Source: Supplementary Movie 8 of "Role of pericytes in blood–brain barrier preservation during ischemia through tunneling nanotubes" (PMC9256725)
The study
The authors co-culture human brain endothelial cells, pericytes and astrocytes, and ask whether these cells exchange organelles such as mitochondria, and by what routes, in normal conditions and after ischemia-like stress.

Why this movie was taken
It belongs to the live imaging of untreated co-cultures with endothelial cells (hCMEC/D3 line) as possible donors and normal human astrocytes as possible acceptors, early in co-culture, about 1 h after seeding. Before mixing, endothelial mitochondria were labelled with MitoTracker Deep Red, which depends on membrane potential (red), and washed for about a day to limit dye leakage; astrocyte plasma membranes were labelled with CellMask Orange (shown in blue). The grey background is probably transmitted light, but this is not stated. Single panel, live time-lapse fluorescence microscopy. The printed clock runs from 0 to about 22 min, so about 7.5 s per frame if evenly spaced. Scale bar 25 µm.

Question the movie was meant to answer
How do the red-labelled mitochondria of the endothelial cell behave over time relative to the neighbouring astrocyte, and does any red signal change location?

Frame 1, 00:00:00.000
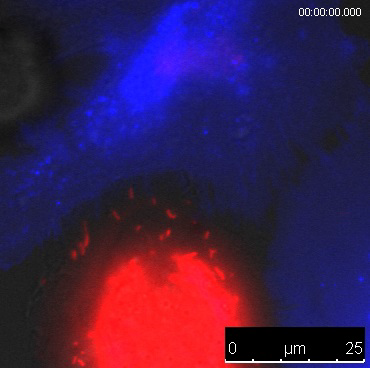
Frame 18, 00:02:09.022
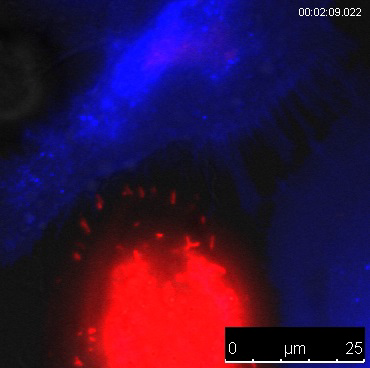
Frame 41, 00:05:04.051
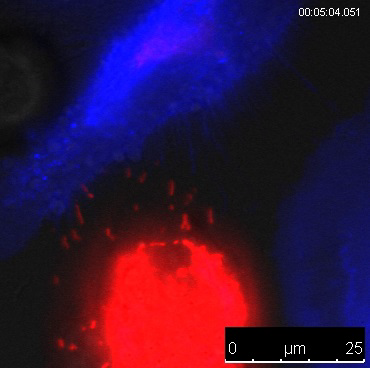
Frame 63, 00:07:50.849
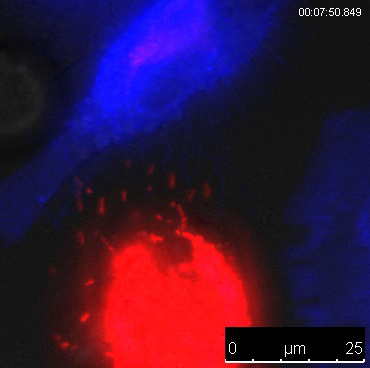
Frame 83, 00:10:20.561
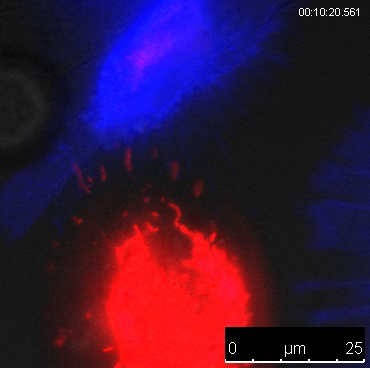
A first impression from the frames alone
Acceptor astrocyte holds a MitoTracker network from the first frame, and it brightens with no visible arrival. Frames show a weak textured signal at time 0 that brightens (about fourfold in sum by the earlier note) and resolves into threads, while no mitochondrion travels to it from the border. Equally CellMask-bright regions lack it, so bleed-through is unlikely. Inference: dye leaves the endothelial cell and stains the astrocyte's own mitochondria, or transfer preceded imaging, with compaction and focus exaggerating the rise. This matters because red signal in an acceptor would then not by itself count transferred organelles.

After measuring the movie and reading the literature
Receiving astrocyte already carries red dye at start
The one astrocyte whose body is in view already holds faint red signal around its nucleus in the first frame, before any mitochondrion is seen to arrive, so red signal alone cannot count mitochondria transferred during this movie; whether it is leaked dye or earlier transfer is untested, and much of its later brightening tracks focus and cell contraction.

The movie is presented as direct handover of endothelial mitochondria to an astrocyte. No test available here separates leaked dye from transferred organelles, and the authors' conditioned-medium control argues against leakage through medium. Within those limits, was the astrocyte already red?

It was, in the one astrocyte whose body is in view. At frame 1 a dim red patch lies far from the contact: 3336 pixels, mean 22, against a background near zero. It is not a copy of CellMask: half of the brightest CellMask pixels carry almost no red, and where blue is unsaturated the fine textures correlate at 0.05-0.34, against 0.96 for simulated bleed-through. A small bleed component remains possible. While the patch roughly doubled in local brightness to frame 81, the gap to the border stayed dark. Dim threads then grew outward from the body. Brighter objects reached the body's edge late, so late arrivals there are not excluded.

The brightening is less secure. It is 3.2-fold, not fourfold. Astrocyte red changes in step with endothelial red (r 0.87) but about 3.5 times as strongly. Between frames 138 and 139 it lost 26% within 7.5 s, and recovered at frame 146, as endothelial red and CellMask moved the same way. Focus or exposure does that; transfer does not. The cell also contracted. Against this reading, astrocyte red rose another 21% after frame 146 while endothelial red fell 6%, and the optical model leaves part of the total rise unexplained. In movie 9, also with endothelial donors, the network fades. Presence repeats in 3 of 4 other movies (9, 1, 2, not 4); brightening in none.

The favoured explanation, inferred at about 55%, is dye staining the astrocyte's own mitochondria before imaging. Real transfer in the preceding hour is the chief rival (about 27%).

The authors anticipated leakage. Supplementary Figure 2 shows astrocytes stained by medium from donors washed for 1 h and none after 24 h. The conditioned-medium test proposed by the first reader was thus done, with a negative result, but it does not test passage at contacts, and Methods say overnight. The patch is visible yet unmarked at time zero in Figure 2 A1; Figure 3 relies on the same dye.

The general caution is published. MitoTracker, Deep Red included, passed from astrocytes to neurons without tagged mitochondria (PMC13030966), and MitoTracker Red passed by contact between other cells (PMC10917768). What is left is narrow: red at time zero in acceptor astrocytes of both endothelial-donor movies opened, despite the long wash, cause unproven.

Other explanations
1. Real mitochondria transferred during the roughly 1 h before imaging, moved to the nucleus, perhaps fused with the host network: about 27%. For: the cells had been together; the paper reports direct transfer and shows labelled mitochondria in GFAP-positive cells at later times. Against: no bright discrete objects in the patch like those at the border. Only a genetic tag would decide.
2. CellMask bleed-through or autofluorescence: about 10%. For: weak positive red-blue texture correlation, untestable saturated core, no CellMask-only movie. Against: r 0.05-0.34 against 0.96 for simulated bleed; half of the brightest CellMask pixels nearly red-free at frame 1; unstained 24 h-wash astrocyte.
3. Another labelled cell above or below, or mixed identity: about 8%. Against: the patch stays with the contracting CellMask body; widefield cannot exclude it.
4. Brightening only: focus, compaction and cropping as main cause about 80%; continuing dye entry about 15% (the residue after frame 146); arrival about 5%.

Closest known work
Nearest: PMC13030966 (opened by passages). Astrocytes with a genetic GFP mitochondrial tag plus MitoTracker: dye reached neuronal mitochondria within minutes without the tag, Deep Red included, also through conditioned medium. Same: Deep Red in brain-cell co-culture, acceptor mitochondria stained without organelles. Differs: astrocytes are donors and neurons acceptors, mouse cells; no 24 h wash seen in the passages read.
PMC10917768 (opened by passages). MitoTracker Red passes between cells without mitochondrial transfer, needs contact, persists with cytochalasin D; 4 h rest of labelled donors did not stop it. Differs: dye and cell types.
PMC9256725 (source, opened): dye staining of astrocytes after a short wash, prevented by 24 h.
Left as new: only that acceptor astrocytes in this endothelial co-culture carry red at time zero despite the long wash, in 2 of 2 endothelial-donor movies opened (8 and 9); the cause is unproven.
PMC11549930, PMC4942965: in search lists only, not opened.

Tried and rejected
Fourfold rise: measured 3.2x. Rise as proof of dye entry: rejected, because steps of -26% in one frame occur with endothelial and CellMask changes. Bleed-through as the main source: not favoured after intensity bins and the texture test, though a small component remains. Right-hand astrocyte as a negative control: only lamella in view. Threads resolving with time: contrast barely changes. Brightening as a general feature: fails in movie 9. Percentiles for movies 1 and 2 mix in CellMask-negative regions, so presence there rests on the brightened views; in movie 2 frame 1 the texture correlation is 0.30, so some bleed is possible there.

